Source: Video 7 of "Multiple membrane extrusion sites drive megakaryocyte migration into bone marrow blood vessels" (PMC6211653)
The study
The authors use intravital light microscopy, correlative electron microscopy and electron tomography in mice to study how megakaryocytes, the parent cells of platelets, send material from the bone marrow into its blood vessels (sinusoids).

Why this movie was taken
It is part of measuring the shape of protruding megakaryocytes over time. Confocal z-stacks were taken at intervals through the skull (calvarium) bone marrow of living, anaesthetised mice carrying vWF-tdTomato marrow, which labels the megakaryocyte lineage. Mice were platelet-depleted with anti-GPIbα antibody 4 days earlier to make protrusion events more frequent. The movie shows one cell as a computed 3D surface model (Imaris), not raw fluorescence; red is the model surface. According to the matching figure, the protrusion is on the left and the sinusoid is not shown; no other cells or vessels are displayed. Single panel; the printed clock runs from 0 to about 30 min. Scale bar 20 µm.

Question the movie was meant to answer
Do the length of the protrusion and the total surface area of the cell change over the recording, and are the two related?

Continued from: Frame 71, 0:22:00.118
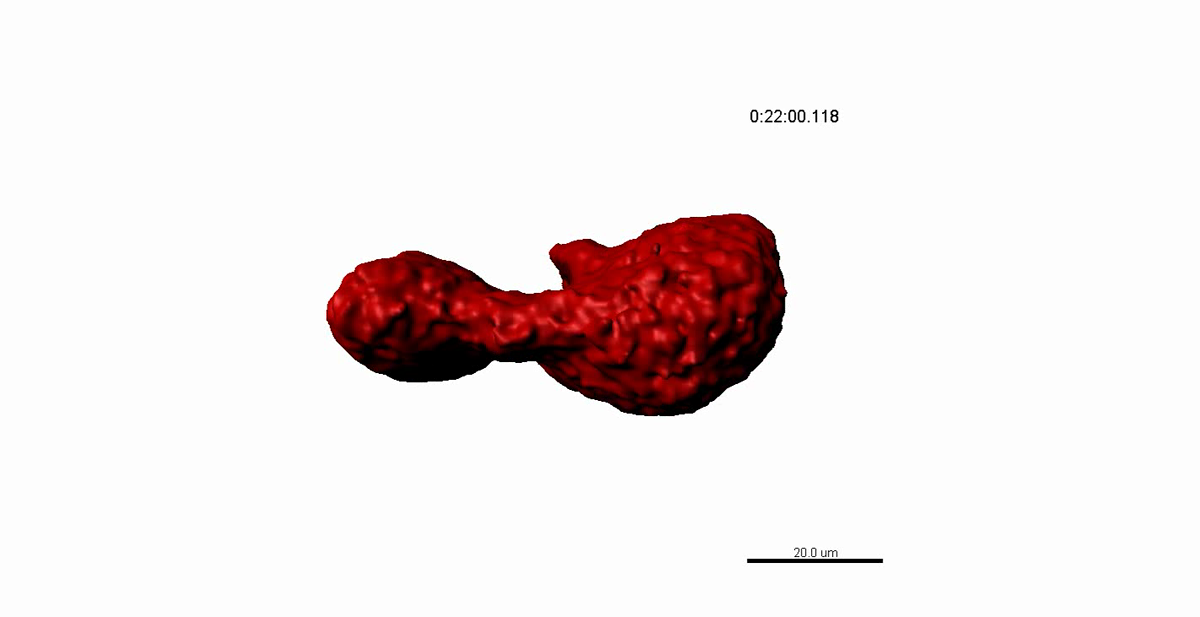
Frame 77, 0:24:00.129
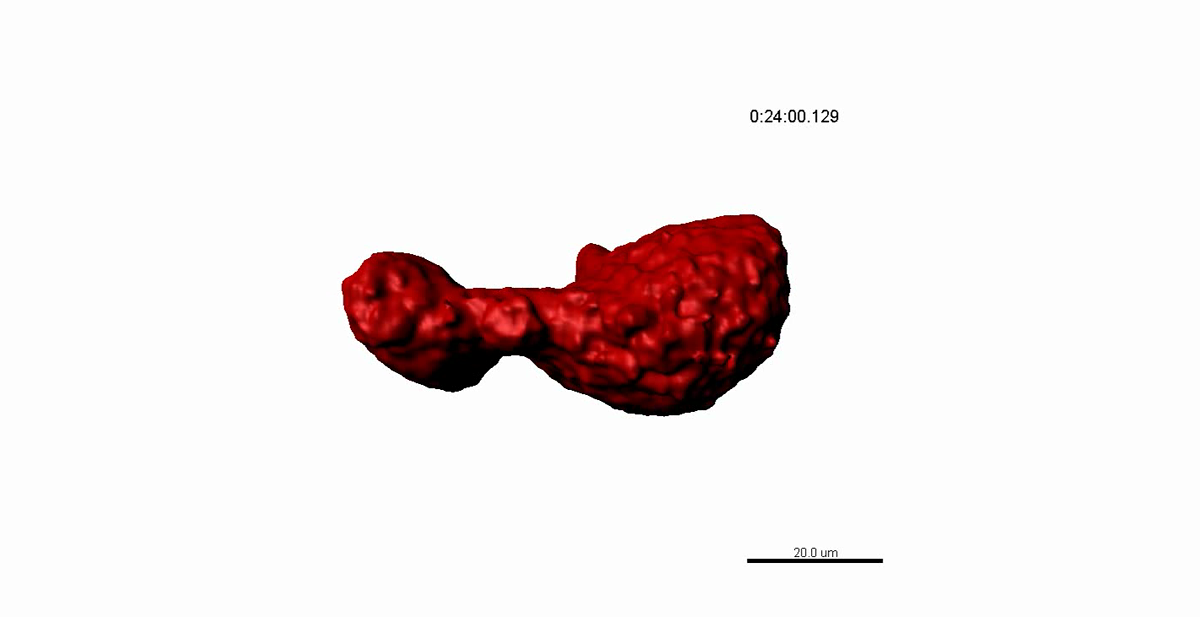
The megakaryocyte partly draws its protrusion back: the tip withdraws about 2.5 µm while the rear moves outward by only about 0.5 µm, so the cell shortens from about 68 to 66 µm. This is the largest tip withdrawal so far, yet most of the extension gained since 14 minutes remains. The bulb shortens by 2–3 µm without broadening across, so it does not simply round up as tension eases. Its tip swings a further 4 µm or so toward the lobe's side and its end turns a rounded face toward the viewer, so part of the shortening may be foreshortening.

The neck stays about 10 µm thick, so its reopening was not a one-frame fluctuation. A rounded swelling on it could be cytoplasm in transit, but its direction cannot be read.

The lobe beside the neck pulls back about 4 µm and becomes blunt, probably by retraction into the body, which makes passive retention at a barrier less convincing. Body depth falls by less than 1 µm and nothing is released. The visible outline shrinks by about 4%, but a bulb swinging out of the plane could hide surface.

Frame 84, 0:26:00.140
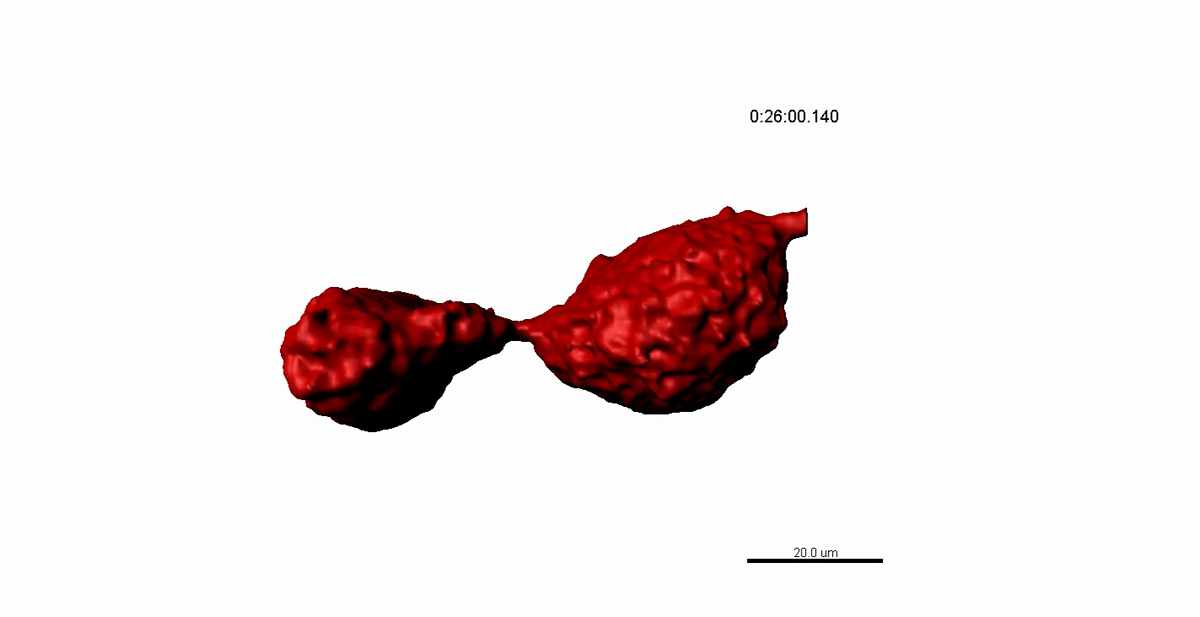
The megakaryocyte reverses its withdrawal and makes its largest advance yet: the tip moves about 9 µm outward (roughly 4.5 µm/min) while the main rear margin barely shifts, so the cell reaches about 75 µm. The neck collapses from about 10 to 3 µm, its thinnest so far, but remains continuous. So thin a neck could precede separation, yet this one has reopened before.

The bulb swings back away from the lobe's side and becomes a tapered cone, fuller than before at about 21 µm wide, with swellings now on its side of the constriction. The outline beyond the neck grows by about a third while that of the body shrinks slightly. Cytoplasm from the thick neck has therefore probably passed into the protrusion, driven by actomyosin squeezing or drawn by unseen blood flow, though rotation adds some of the change. The narrowest point stays nearly fixed relative to the body, making a local barrier plausible again.

Total outline area rises about 5% with body depth unchanged, a stronger hint of added surface, although neck thinning offsets some of it. The flat face at the bulb's end may be contact with a wall or clipping by the imaged volume. The new square-ended rear stub could be a clipped extension or adjoining signal, and should not be counted as growth.

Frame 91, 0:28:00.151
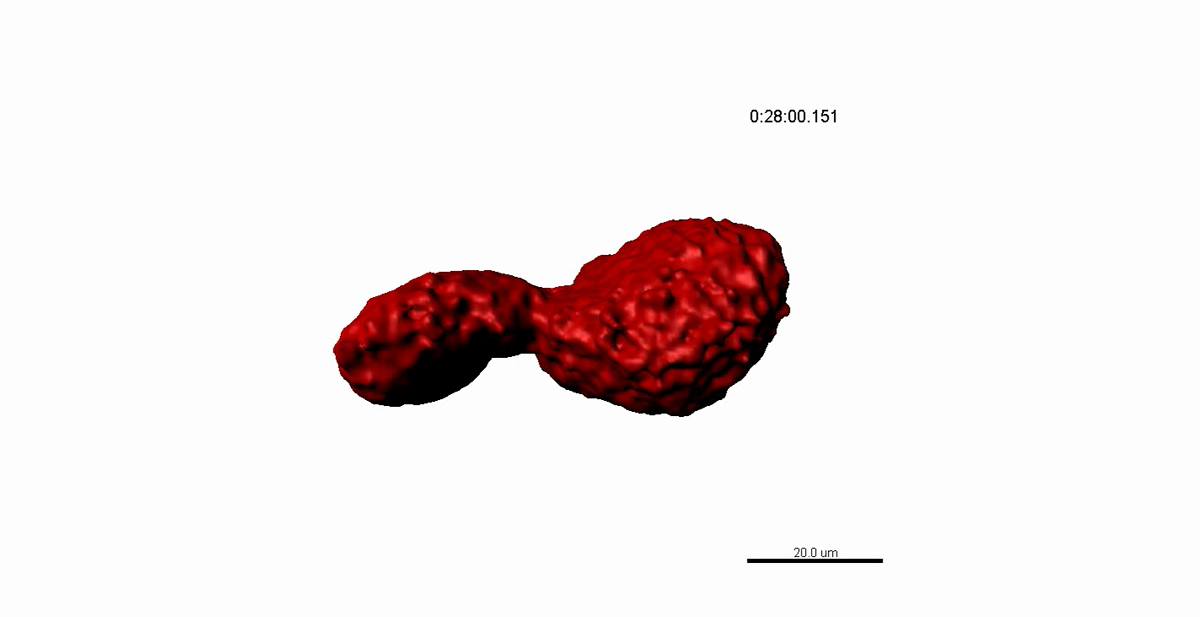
The megakaryocyte recoils: its tip withdraws about 8 µm (roughly 4 µm/min) while the main rear margin stays put, so the cell shortens from about 75 to 67 µm, undoing most of the last advance. The neck thickens from about 3 to 10 µm, a second reopening, so even so thin a neck did not commit the cell to release.

The bulb slims from about 21 to 17–18 µm and the protrusion becomes an arched, sausage-like cylinder. Cytoplasm has probably flowed back from bulb to neck as tension eased; rotation of a flattened bulb could contribute. Neck thinning with extension and thickening with withdrawal suggest elastic stretch and recoil, perhaps under fluctuating blood flow or actomyosin tension, and argue against a rigid opening.

The body is no shallower, if anything about 1 µm deeper, and the rear stub's disappearance supports excluding it. The visible outline area falls about 5% with length, so any membrane gained at 26 minutes may have been refolded or drawn in, or merely redistributed. Net extension since the start remains about 14 µm.

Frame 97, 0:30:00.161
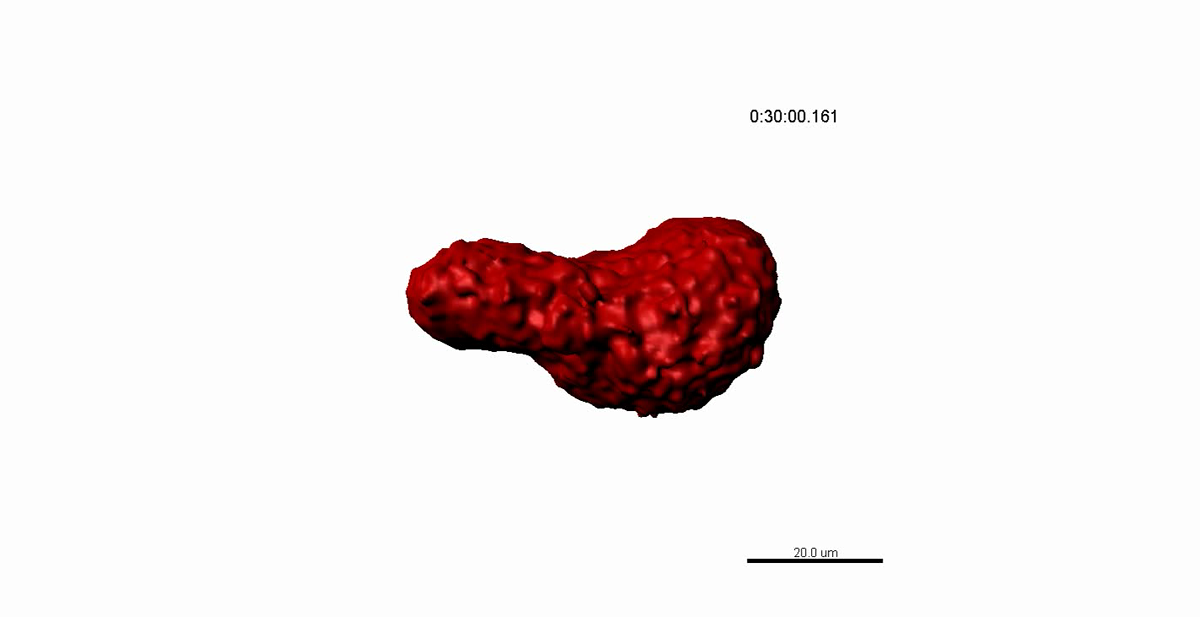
The megakaryocyte collapses its protrusion toward the body in the largest and fastest movement of the recording: the tip withdraws about 11 µm (roughly 5 µm/min) while the rear moves in only about 1 µm. The cell falls from about 67 to 55 µm long, within 2–3 µm of its starting length, so most of the net extension is lost in one step.

The neck fills from about 10 to 15 µm, leaving a broad, blunt protrusion again. Cytoplasm has probably flowed back as tension eased or actomyosin pulled it in. The tip also swings sideways and a crease crosses the protrusion's base, so foreshortening or folding over the body may exaggerate the shortening. Body depth stays about 29 µm, giving no sign of returned volume in this view. Shedding of the end is possible, but no thin neck or separate fragment is seen.

Length clearly fluctuates, and the visible outline area falls with it, by about 12%, to some 9% below its starting value although the cell is slightly longer than at the start. Length alone therefore does not set visible area. Whether total surface tracks length, through exchange with internal membrane, needs the 3D measurements.

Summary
Megakaryocytes supply platelets by sending cytoplasm into marrow sinusoids. They hold a large internal membrane reserve that can, in principle, join the plasma membrane. This cell begins about 53 µm long with one thick, blunt protrusion, not a slender proplatelet. Until 10 minutes it creeps outward unevenly. From 12 to 20 minutes it extends from about 56 to 69 µm, while its neck thins from about 15 to 5 µm and its end becomes a bulb. At 22–24 minutes the neck reopens to about 10 µm and the tip slips back. At 26 minutes the cell surges to about 75 µm on a 3 µm neck, then recoils to 67 µm at 28 minutes and 55 µm at 30, ending broad and blunt again. No detached fragment is seen. Cytoplasm probably shuttles between body and protrusion, but actomyosin, microtubules, blood flow and vessel wall are all unseen, so the driving force is unknown.

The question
The movie answers this partly. Protrusion length clearly changes: it grows from 12 to 20 minutes, peaks at 26 and falls by 30. Total length understates the lasting change, because at 30 minutes the tip remains 6–7 µm beyond its start while the rear has moved in about 4 µm. The area of the cell's outline rises and falls with length (correlation about 0.84 over 16 time points in this one cell), so surface area probably does too. The link is loose: at 26 minutes length is about 40% above its start but outline area only about 9%, and at 30 minutes the outline is about 9% smaller than at the start although the cell is slightly longer. Outline area is not surface area. Rotation, the hidden dimension, the slow fall in body depth from about 34 to 29 µm and possible clipping at 26 minutes could all alter the relation. A smooth shape also needs more surface simply to become dumbbell-shaped, so covariation would be compatible with drawing on internal membrane or unfolding the existing surface. In the study's tomography of another protrusion tip, fusions between internal and plasma membrane are marked, which makes a supply route plausible but does not show it here. Per-frame model area and volume are needed.

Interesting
1. The neck narrows to 3–5 µm twice and reopens, so deep constriction does not commit the cell to release. The reopening is fairly certain, though a rotating flattened neck could mimic part of it. Endothelial pores measured elsewhere in mouse marrow average about 4.3 µm (PMC12507435), close to the thinnest neck, but a rigid pore of that size at the neck would not allow it to reach 10–15 µm. Measuring minimum cross-sections in 3D with the endothelium labelled would show whether the vessel wall pinches the cell.

2. Late advance and withdrawal are similarly fast (about 4–5 µm/min), and the neck is thinner when the cell is longer (correlation about −0.93). This suggests elastic stretch and recoil under fluctuating flow or contractility. The coupling is not strict, since at 22 minutes the neck doubles in width with almost no shortening, and the cause is a guess. In the study's intravital movie of another site, extensions inside a marked sinusoid also bend and shift within minutes. Faster imaging with flow tracers, brief flow reduction or myosin inhibition could separate these.

3. By 30 minutes both tip and rear lie farther toward the protrusion side. The whole cell may be moving in that direction rather than only extending an arm, but confidence is low because tissue drift could do the same. Tracking the nucleus against fixed vessel or bone landmarks would decide.

